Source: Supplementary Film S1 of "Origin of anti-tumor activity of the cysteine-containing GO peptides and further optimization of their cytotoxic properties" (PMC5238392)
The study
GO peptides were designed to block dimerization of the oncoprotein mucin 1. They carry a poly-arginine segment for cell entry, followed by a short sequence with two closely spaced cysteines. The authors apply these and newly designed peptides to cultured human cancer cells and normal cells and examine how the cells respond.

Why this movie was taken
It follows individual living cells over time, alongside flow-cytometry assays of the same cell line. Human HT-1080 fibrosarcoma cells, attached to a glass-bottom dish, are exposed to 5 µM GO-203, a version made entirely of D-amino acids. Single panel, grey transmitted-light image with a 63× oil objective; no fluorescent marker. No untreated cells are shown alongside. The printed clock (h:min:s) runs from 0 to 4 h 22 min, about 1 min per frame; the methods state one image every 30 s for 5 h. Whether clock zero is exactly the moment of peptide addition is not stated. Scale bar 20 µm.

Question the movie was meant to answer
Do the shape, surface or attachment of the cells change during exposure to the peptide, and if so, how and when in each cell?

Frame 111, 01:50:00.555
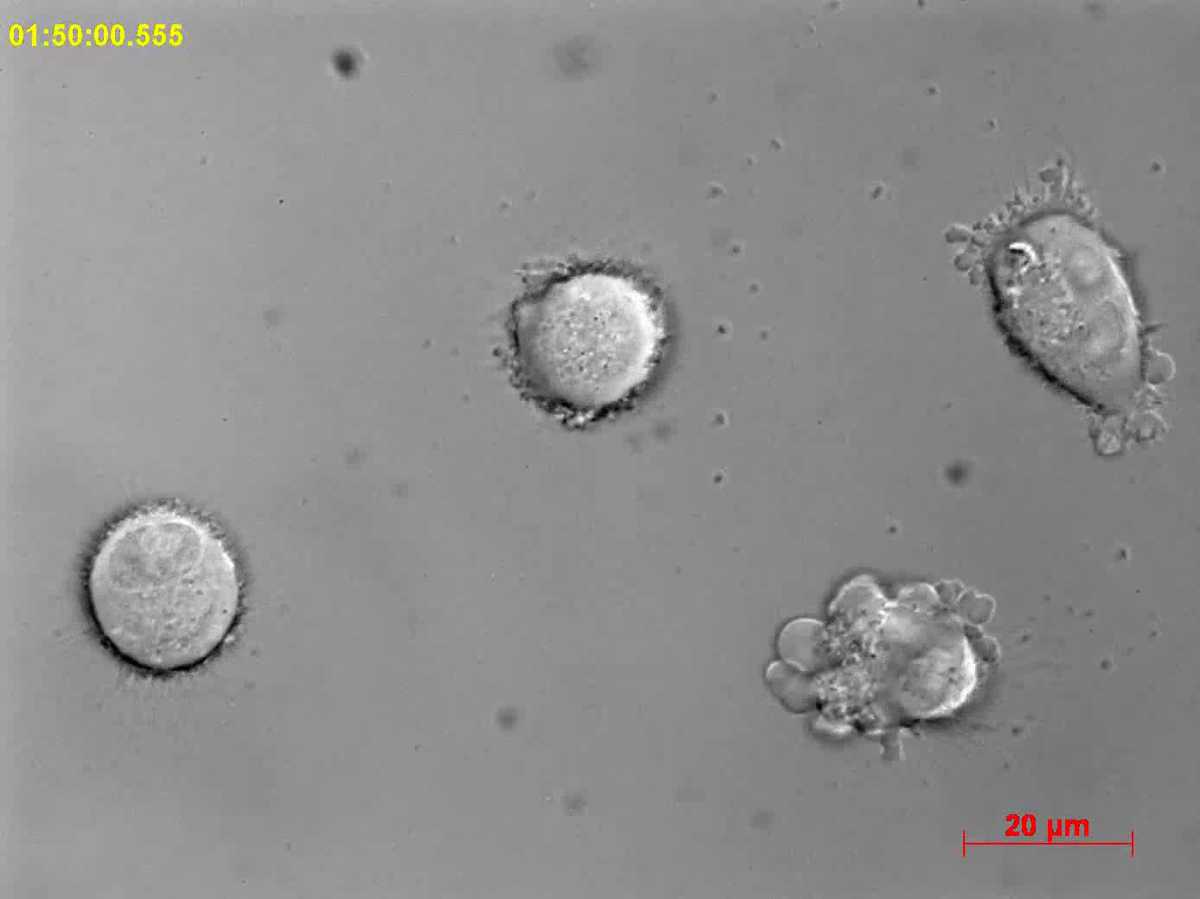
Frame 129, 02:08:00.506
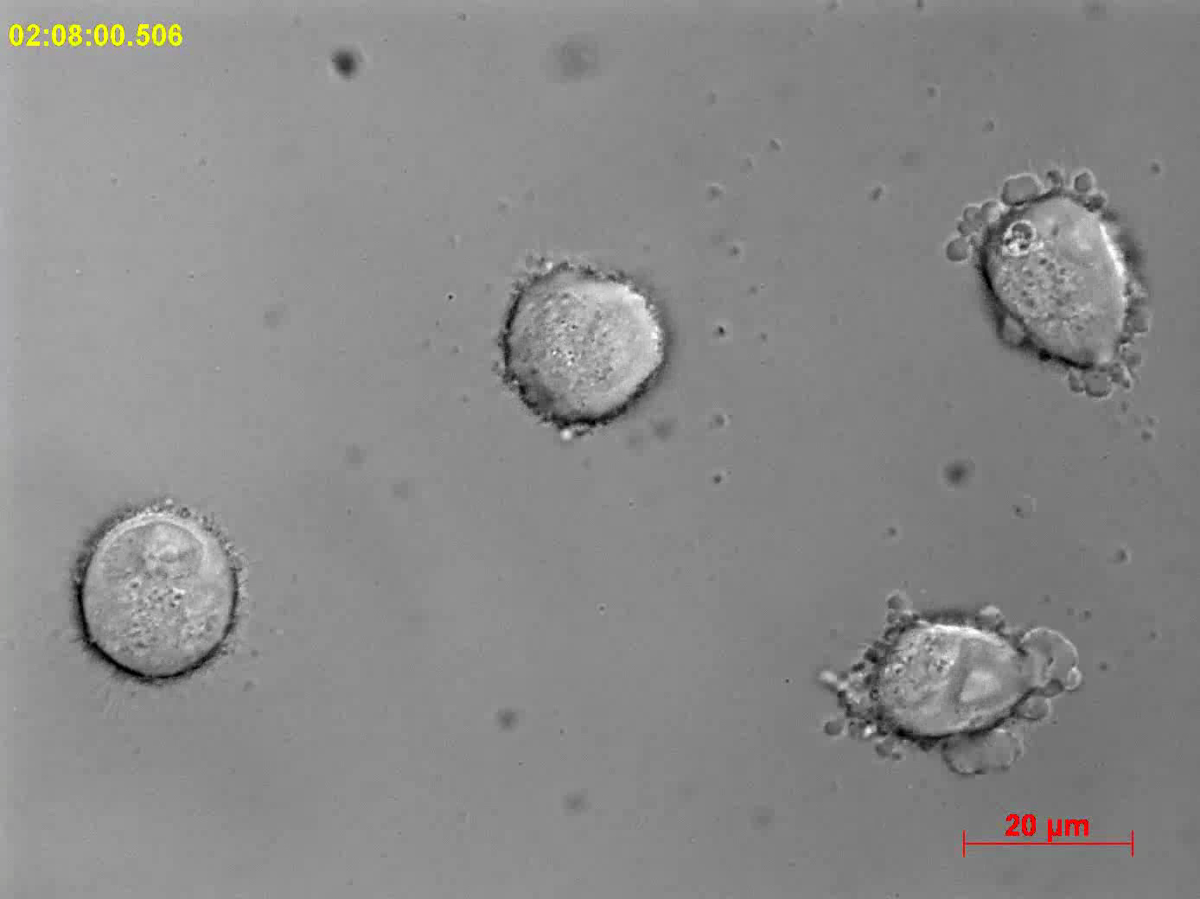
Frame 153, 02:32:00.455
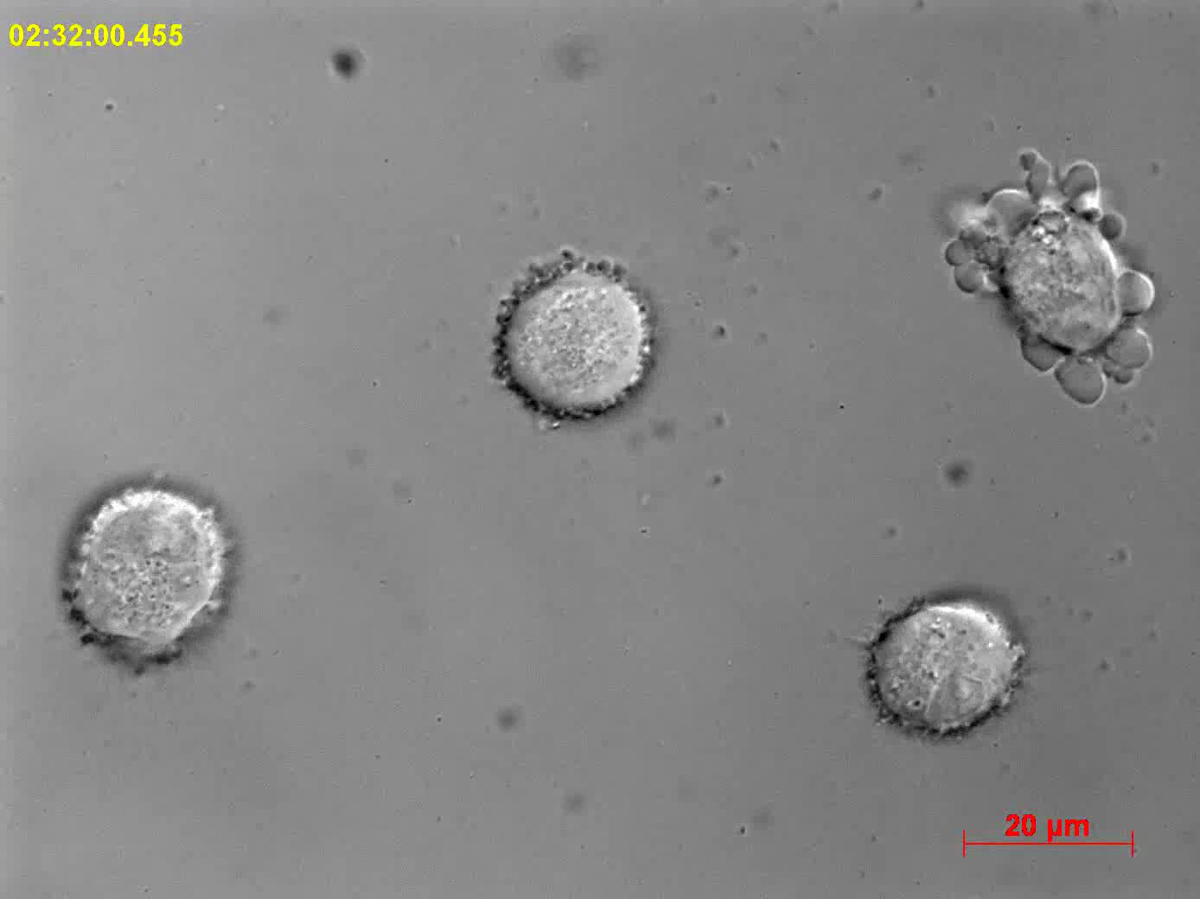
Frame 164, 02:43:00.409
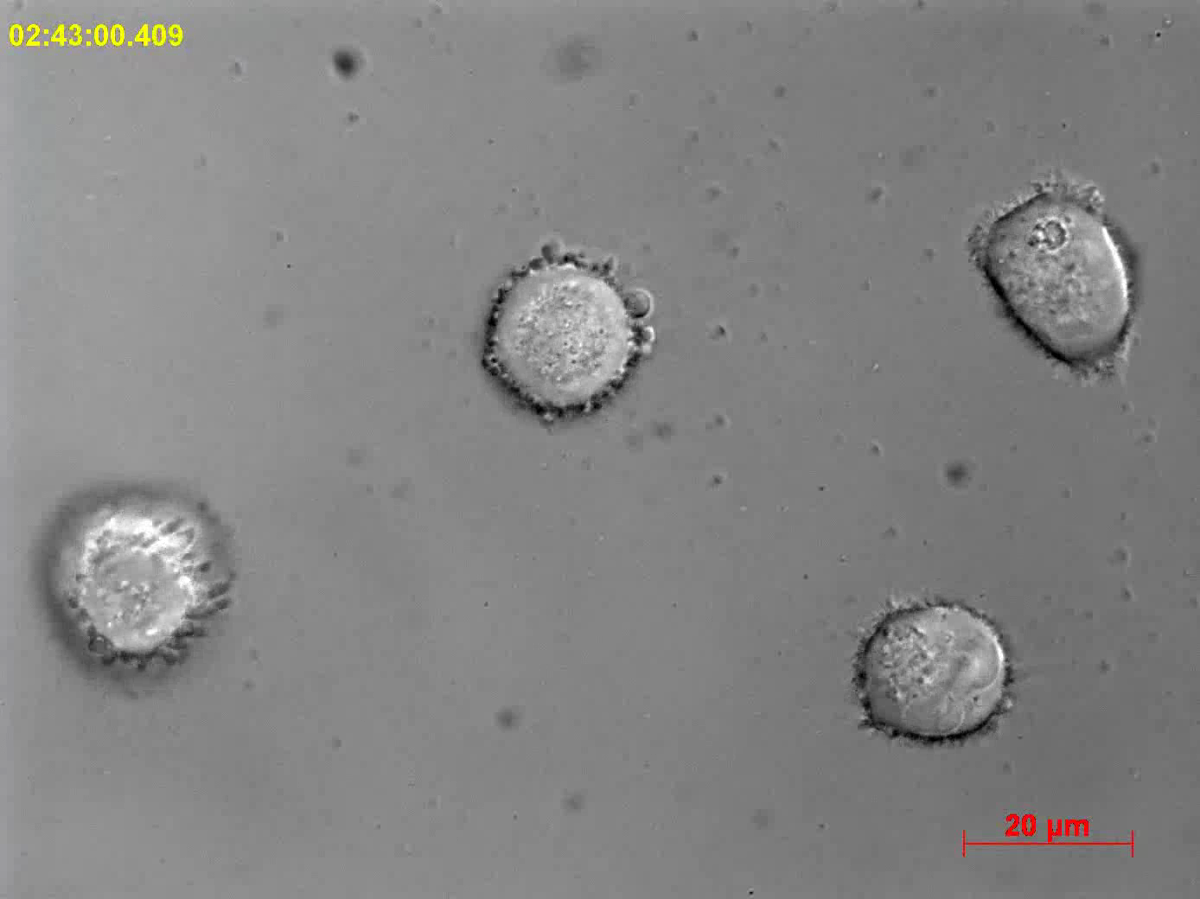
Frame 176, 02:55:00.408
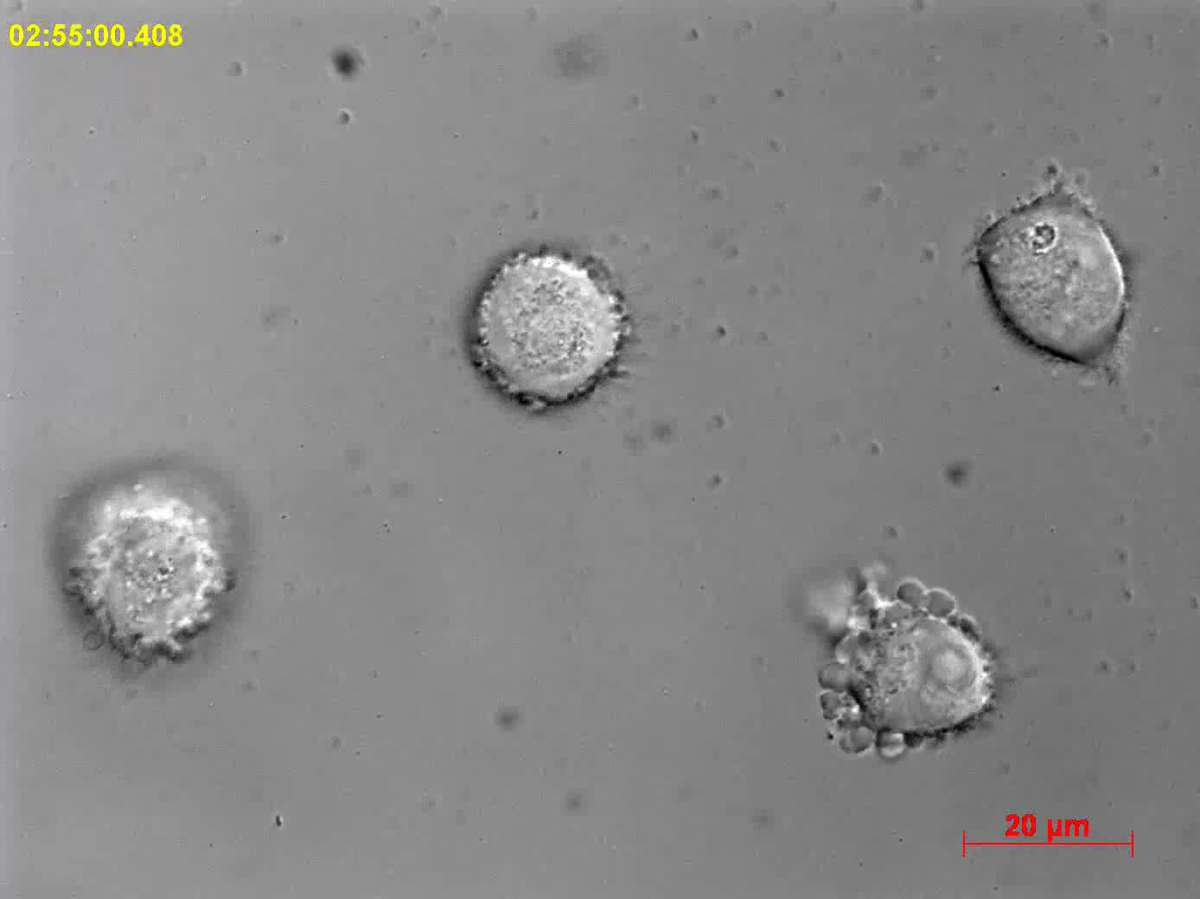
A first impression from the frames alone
Three cells paled roughly 90–112 min after their last sustained large-scale blebbing; the cell that kept restarting its blebbing survived. Seen and noted: sustained large blebbing subsided in the isolated and central cells at about 99 min and in the upper cell at 154 min. These cells paled at about 188–190, 211 and 262 min. The lower cell burst again at 173 and 238 min and still had high contrast at the end. The lags (about 90, 112 and 108 min) vary less than the paling times do. Inference: the end of cycling may mark falling ATP or loss of the cortical recapture that also repairs membrane, so blebbing could reflect surviving competence rather than progress toward death. Limits: only three deaths, the isolated cell made one late bleb at 167 min, and a shared exposure effect with cell-to-cell variation could give the same order.

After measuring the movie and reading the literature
Bubbling cells calm down before seeming to burst
In one film of four peptide-treated cancer cells, three ended their sustained bubbling about 90 to 113 minutes before fading, but one of these clearly bubbled again just before fading, so a fixed delay depends on how bubbling is counted, and one cell still intact when filming stopped cannot show that bubbling protects.

What this film cannot test comes first: there is no permeability dye, ATP reading, contraction block, untreated film or second film. The test that could be run, one bleb cut for all cells, went mostly against the finding.

Four HT-1080 cells in 5 uM GO-203 contract and bleb vigorously. In 4 of 4 the sustained phase ends abruptly: frames 97-99 in the isolated and central cells, about 155 in the upper cell, 145 in the lower (upper by eye). Three of four later pale: half-loss of contrast at frame 188 and 211, and the first signs at 261-263 in the upper cell, where the film ends. From the end of the main phase these three intervals are about 90, 113 and 106 min, less scattered than the paling times (SD 11.8 against 37.9). With two tied stops, shuffling does as well in 2 of 6 orders.

That regularity depends on ignoring late bouts. If the last bout above one relative cut is used, cuts of 20-60% shorten the isolated cell's lag to 1-31 min and the SD rises to 45-64; only 70-80% restores 92, 115 and 107. The late bouts are partly surface wrinkling, but at 176-188 the isolated cell grows clear, large blebs and then pales. The central cell seems to burst at 206-211, though out of focus and below the automatic cut. The upper cell paled with no visible bleb burst. So late blebbing directly before paling is clear in 1 of 3 and possible in another.

Nor does the lower cell show that restarting protects. It is 1 of 4, and was filmed for 118 min after its first stop, about 5 min past the longest lag, and only about 75 after its frame-188 stop. The central cell also paused and restarted and still died. Roughly half or more of HT-1080 cells survive this dose in the paper's own assays, so an intact cell is unsurprising.

The likeliest account is staged death at a different pace in each cell. That paling is lysis, and any role of ATP or repair, are inferences.

The passages and figures examined in the source paper describe onset and 1 h 20 min, not the end of blebbing or paling. The nearest opened paper already describes blebbing then rupture, and low motion before rupture, by frame difference. What remains new is three intervals in one film, for these cells only.

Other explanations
1. End of sustained blebbing starts a roughly fixed countdown (e.g. falling ATP). About 10%, lowered. For: 3 lags of 90-113 min by main-phase end; rhodamine 123 falls at 90-100 min in suspended cells at this dose (Fig. 6A; text). Against: lag SD 45-64 at cuts of 20-60%; tied stops; n=3; no ATP signal.
2. Continued blebbing protects by quarantining or repairing membrane. About 8%. For: established for pore-forming toxins. Against: rests on 1 of 4 cells, censored; the central cell blebbed from frame 1, restarted once and died second of three; the isolated cell died straight after late blebs.
3. Pattern is chance or choice of definition. About 15%. For: threshold dependence and 2 in 6 permutations. Against: end of the main phase is robust to pixel threshold.
4. Focus or lighting artefact. Under 5%: stops differ between cells and debris stays sharp. Focus does limit scoring after about frame 152 (isolated) and 200 (central).

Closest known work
Nearest opened: PMC6994697 (by keyword). Label-free phase imaging of prostate cells with caspase and PI signals; a frame-difference score tracks motion; intense blebbing then rupture in one class, low motion before rupture in another. Same: bleb activity followed by rupture. Differs: other cells and drugs; no bleb-end-to-rupture lag in the passages read. Left as new: only three main-phase-end-to-paling intervals (90-113 min) for GO-203 in HT-1080.
PMC6420883 (opened by keyword): review of blebbing and shedding as protection from pore-forming toxins, citing Babiychuk 2011 'Blebbing confers resistance against cell lysis' (not opened). Same: protective-bleb idea. Differs: toxin pores.
PMC4979437, not opened (abstract opening): apoptosis culminates in secondary necrosis for lack of ATP.
PMC12401683, not opened (abstract opening): NINJ1 and rupture in secondary necrosis.
PMC4111512, not opened (abstract opening): late-phase blebbing after ExoU.

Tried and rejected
Box contrast and raw frame difference: mix in lighting shifts; replaced by band-passed moving-pixel counts. Preset cuts to separate restarts from late bouts: none gives two restarts in the lower cell and none in the isolated cell. Lag under every cut and end guard: went against a regular lag below 70%. Central-cell terminal burst: seen by eye, not detected by the cut. Body area as swelling: outline includes halo and fails on paled cells; no swelling claim is made. Spliced or frozen frames: none found. Searches for a published interval: none in the results shown.

